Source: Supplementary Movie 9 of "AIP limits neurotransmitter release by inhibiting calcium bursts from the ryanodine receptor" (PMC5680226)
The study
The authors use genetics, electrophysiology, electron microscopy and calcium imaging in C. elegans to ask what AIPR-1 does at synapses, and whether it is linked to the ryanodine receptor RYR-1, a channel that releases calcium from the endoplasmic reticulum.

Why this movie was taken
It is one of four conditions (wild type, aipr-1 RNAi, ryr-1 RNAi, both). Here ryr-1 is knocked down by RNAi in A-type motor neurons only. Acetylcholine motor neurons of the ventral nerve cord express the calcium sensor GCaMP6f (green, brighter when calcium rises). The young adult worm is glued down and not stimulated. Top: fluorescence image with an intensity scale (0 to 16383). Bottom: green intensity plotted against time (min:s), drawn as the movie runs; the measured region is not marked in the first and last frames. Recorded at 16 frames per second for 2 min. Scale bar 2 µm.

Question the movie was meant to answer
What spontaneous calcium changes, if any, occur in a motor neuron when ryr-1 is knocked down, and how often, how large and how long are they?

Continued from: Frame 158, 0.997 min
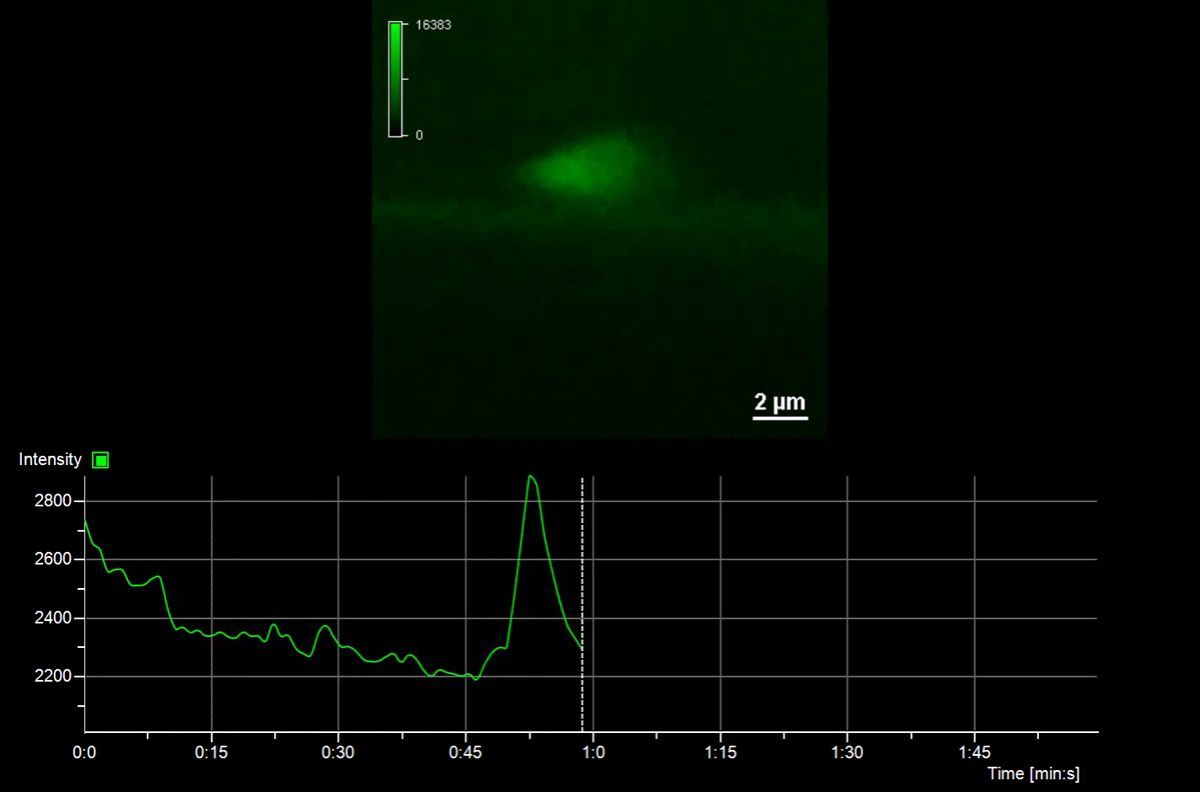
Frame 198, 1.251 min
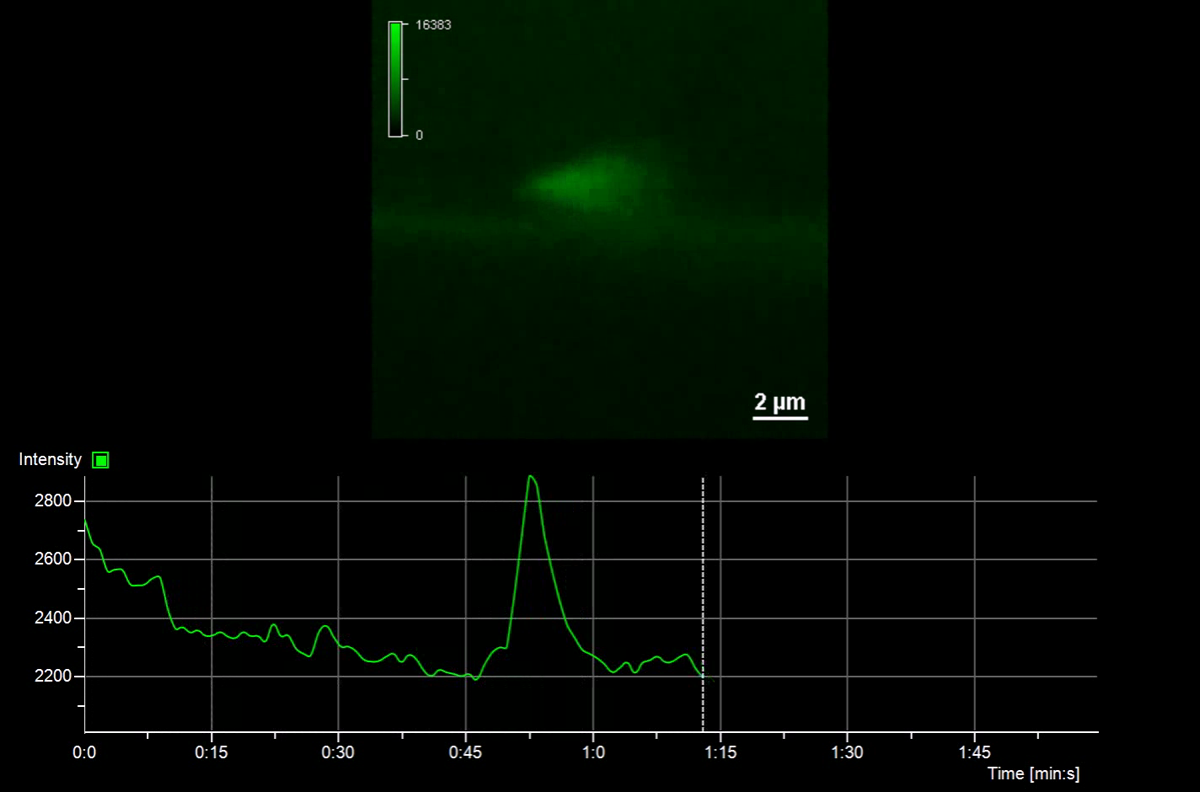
The motor neuron finishes clearing its calcium transient and then stays quiet, firing no second event in the 20 s since its peak (plot clock). GCaMP6f slips from about 2290 to 2215 by 62–63 s, close to the 2190–2200 low before the event. The soma, which was still about 20% elevated at 59 s, also returns to nearly its pre-event brightness over the same few seconds. This slow tail stretches the event to roughly 12 s overall. Pumps and exchangers have probably restored resting calcium, and the similar level before and after suggests little net bleaching across the event.

Later ripples between about 2210 and 2275 are too small to count as transients. The worm's body carries the soma about 2 µm along the cord, blunt end leading, then back by 73 s. The signal falls to about 2200 during that return as the blunt half and cord blur, so defocus probably explains this drop.

One clear event in 73 s shows infrequent activity here, but cannot show that reduced RYR-1 causes it.

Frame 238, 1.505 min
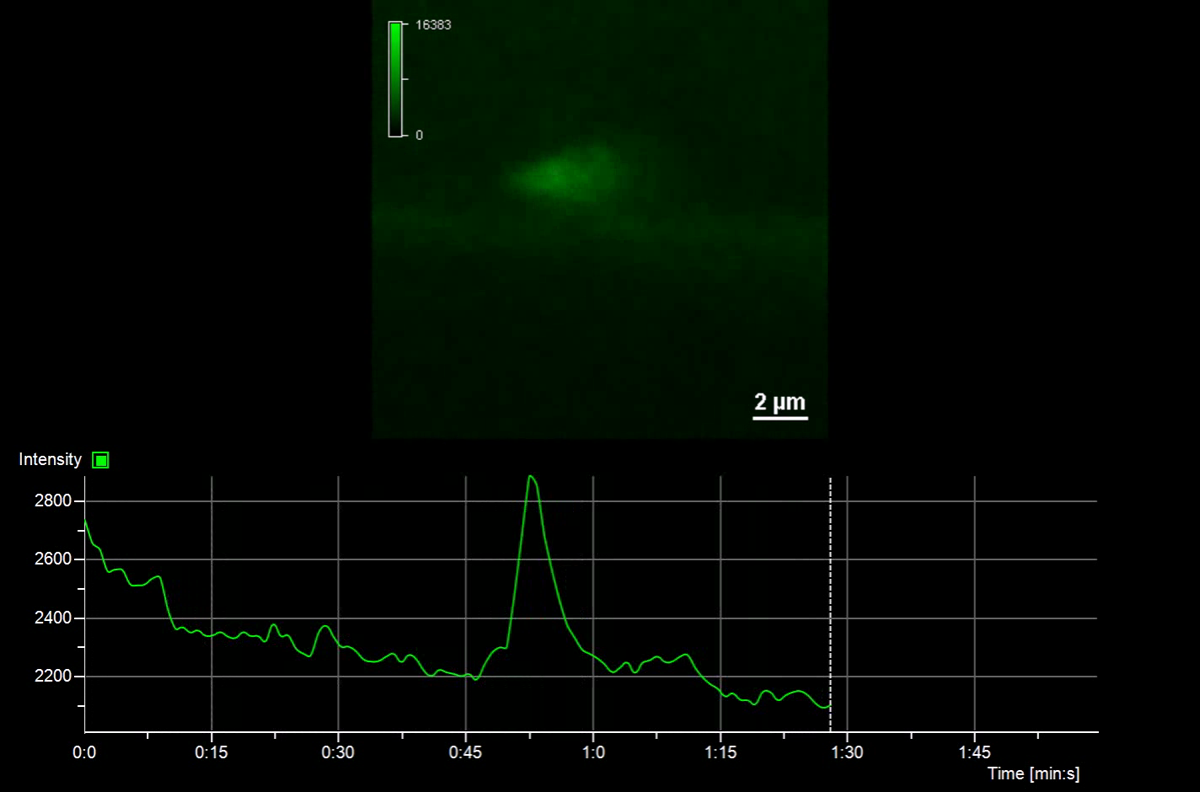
The motor neuron stays quiet, with no second clear calcium transient in the 35 s since its peak (plot clock). GCaMP6f slides from about 2200 to 2105 by 79 s. Two bumps, near 80 and 84 s, reach only about 2150 (roughly 2%). The first coincides with the worm's body carrying the soma about 1 µm along the cord, blunt end leading, so neither counts as calcium entry.

Between about 82 and 88 s, the body pulls the soma back some 1.7 µm, tapered end leading, and slightly away from the cord. The signal ends near 2090, about 23% below the start. The cord blurs as the soma shifts, so defocus probably contributes, with slow bleaching or a small fall in resting calcium also possible. This new low weakens my earlier view that the pre- and post-event levels showed little bleaching and a restored resting level.

The baseline drift is gradual, unlike the transient, so one clear event in 88 s remains the count for this cell.

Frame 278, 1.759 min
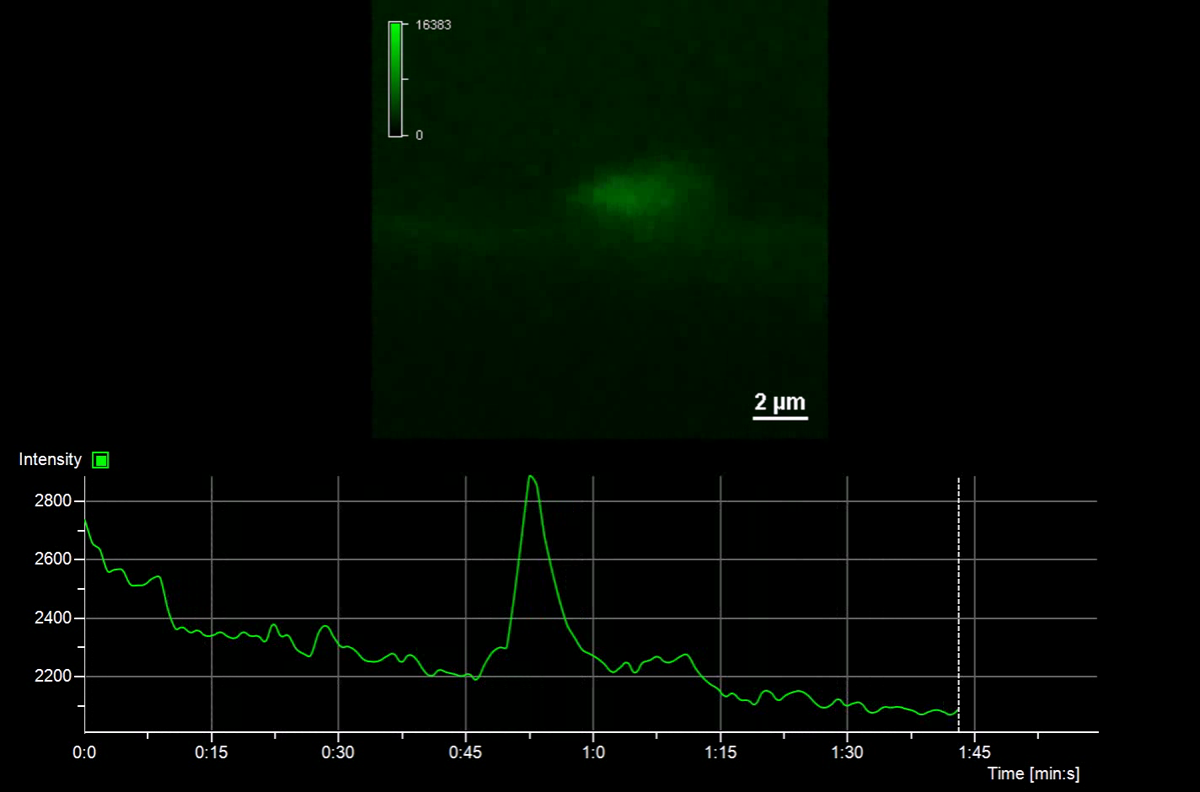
The motor neuron stays quiet, with no second calcium transient in the 50 s since its peak (plot clock). GCaMP6f drifts only from about 2090 to 2070 by 103 s, roughly 24% below the start, with ripples of about 1% or so. The soma, however, dims by about 10% over its surroundings during this stretch, which the wide measured area largely hides. The flat trace is therefore no evidence that calcium entry and clearance are in balance. Slow bleaching, defocus or a small fall in resting calcium could dim the soma, and raw intensity cannot separate them.

The worm's body creeps the soma more than 1 µm along the cord, blunt end leading, while the blunt half blurs. After about 102 s it carries the soma a further 1.1 µm within a second and closer to the cord, and the cord looks fainter. The signal gains only about 1% during this faster shift, so displacement of this size need not produce a large rise. That modestly supports calcium entry as the cause of the 53 s peak.

One clear event in 103 s is still the count, too few to attribute its rarity to reduced RYR-1.

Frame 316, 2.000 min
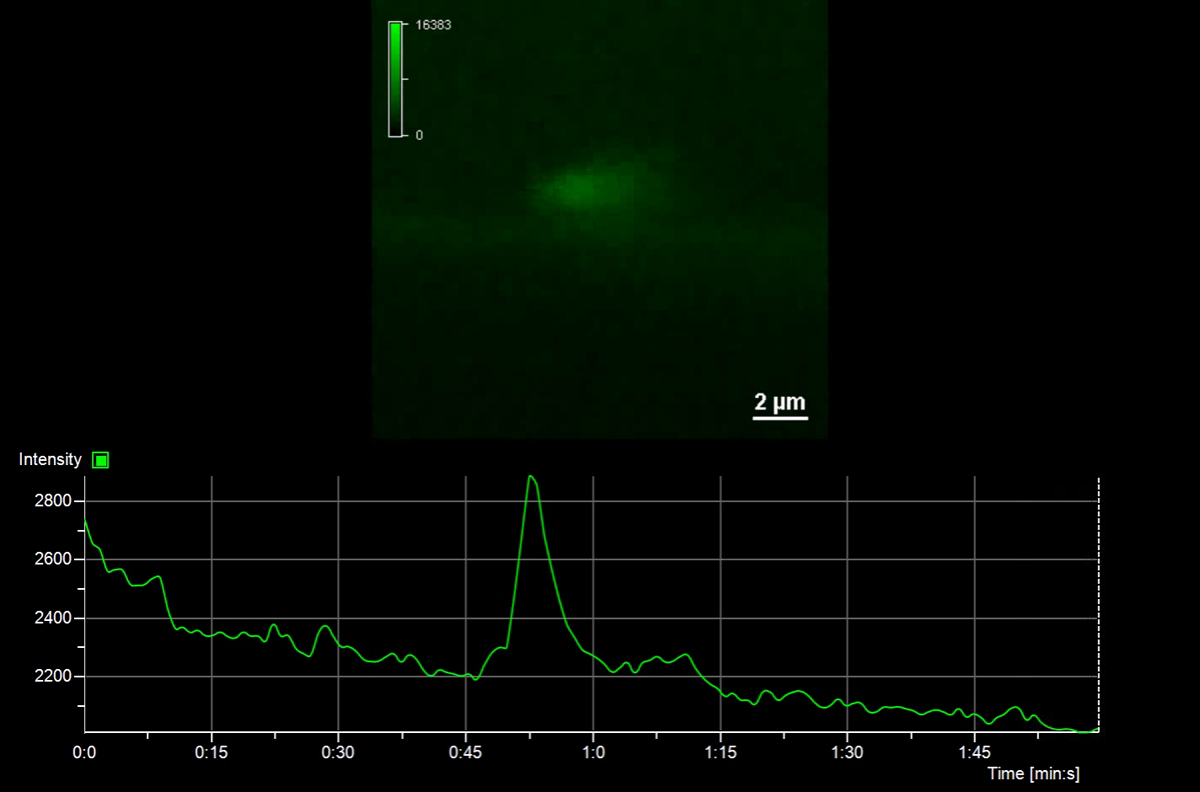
The motor neuron ends the recording without a second clear calcium transient. GCaMP6f dips to about 2035 near 107 s (plot clock), rises about 3% to 2095 by 110 s, then falls to about 2010 by 117 s, roughly 26% below the start. During the small bump the soma brightens by about 16% over its surroundings for two images and then falls back, while the cord does not brighten. A weak calcium influx is therefore plausible, but the worm's body is moving the cell and the rise resembles the 28 s candidate, so I do not count it as a clear event.

The body carries the soma about 1.7 µm along the cord, tapered end leading, and its blunt half fades and blurs as the signal falls. Defocus therefore probably contributes, with bleaching or lower resting calcium still possible.

The count is one clear event in two minutes: the soma's fluorescence over its surroundings slightly more than doubles (about 25% of the plotted signal), for 4–5 s at half height and roughly 12 s including its slow tail. This neuron can therefore still generate a large calcium rise under ryr-1 RNAi, although knockdown may be incomplete. Whether reduced RYR-1 changes event frequency, size or duration requires many cells and the other conditions.

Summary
A cholinergic motor neuron, presumably A-type, rests with GCaMP6f moderately bright beside the fainter nerve cord. In other work, voltage-gated calcium entry at worm synapses is amplified by ryanodine receptors [PMC10023163], and pumps and exchangers clear calcium. Here RYR-1 is reduced, perhaps incompletely. The plotted signal behaves like the average of a wide fixed area, mostly cord and dim tissue, so it understates the cell. It falls from about 2730 to 2200 by 41 s (plot clock). Bumps near 22, 28 and 110 s reach 2–5% (soma 9–17%) and are weak candidates confounded by movement. From 46 s the signal climbs to 2300 as the soma returns to focus. It then rises steeply from 50 s to about 2880 near 53 s. Both halves of the soma brighten together and slightly more than double over their surroundings. The cord beyond the blunt end brightens too, mostly with a sideways jerk, and the rest of the cord little. Calcium entry is the best explanation. The signal is back to 2300 by 59 s, and the soma returns to its earlier level by 62–63 s. No second clear transient follows, and the signal drifts to about 2010. Soma, cord and surrounding tissue all dim, so bleaching and defocus probably cause much of the decline.

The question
The movie answers this partly. Under ryr-1 RNAi, this neuron shows one convincing spontaneous calcium transient in 2 min. The soma's fluorescence rises about 115–125% over its surroundings (25% of the plotted signal), with a width of 4–5 s at half height and roughly 12 s overall. The 0.844 min frame shows the level before it, 0.921 min the bright soma just past the peak, and 2.000 min the complete trace with no comparable event. The small bumps cannot be counted securely. Amplitude is approximate because focus changes at the onset. The paper's wild-type movie shows at least five rises in 2 min, the largest nearly doubling the soma's brightness. This cell is therefore less active than that one, but its event is not smaller. One cell per condition cannot show whether RYR-1 loss alters frequency, size or duration. That needs many cells and a knockdown check.

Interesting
1. The signal steps up about 5% at 46–50 s, just before the large rise. The neuron could be depolarizing gradually before crossing a threshold, but refocusing coincides and the soma gains only a few per cent over its surroundings, so confidence is low. A calcium-insensitive red reference in the same cell, or voltage recording, would separate these.

2. The transient rises over about 2.5 s and involves the whole soma. This could reflect prolonged depolarization or repeated entry rather than one brief event; confidence is moderate. In other work, A-type neurons generate slow calcium oscillations that depend on the UNC-2 channel, occasional in intact animals and about every 50 s once premotor interneurons and B-type neurons are removed [PMC5780044]. Simultaneous patch recording and calcium imaging, with unc-2 mutants, would test it. Stronger RYR-1 removal would reveal any contribution from residual receptor.

3. The worm's body jerks sideways as the transient begins, and the soma then moves along the cord, tapered end leading. The neuron could be helping to drive muscle contraction, or movement could be activating it through stretch or circuit input. Confidence is low, since similar shifts occur without transients. Simultaneous neuron and muscle imaging, optogenetic silencing of the neuron, and muscle paralysis would test the direction.

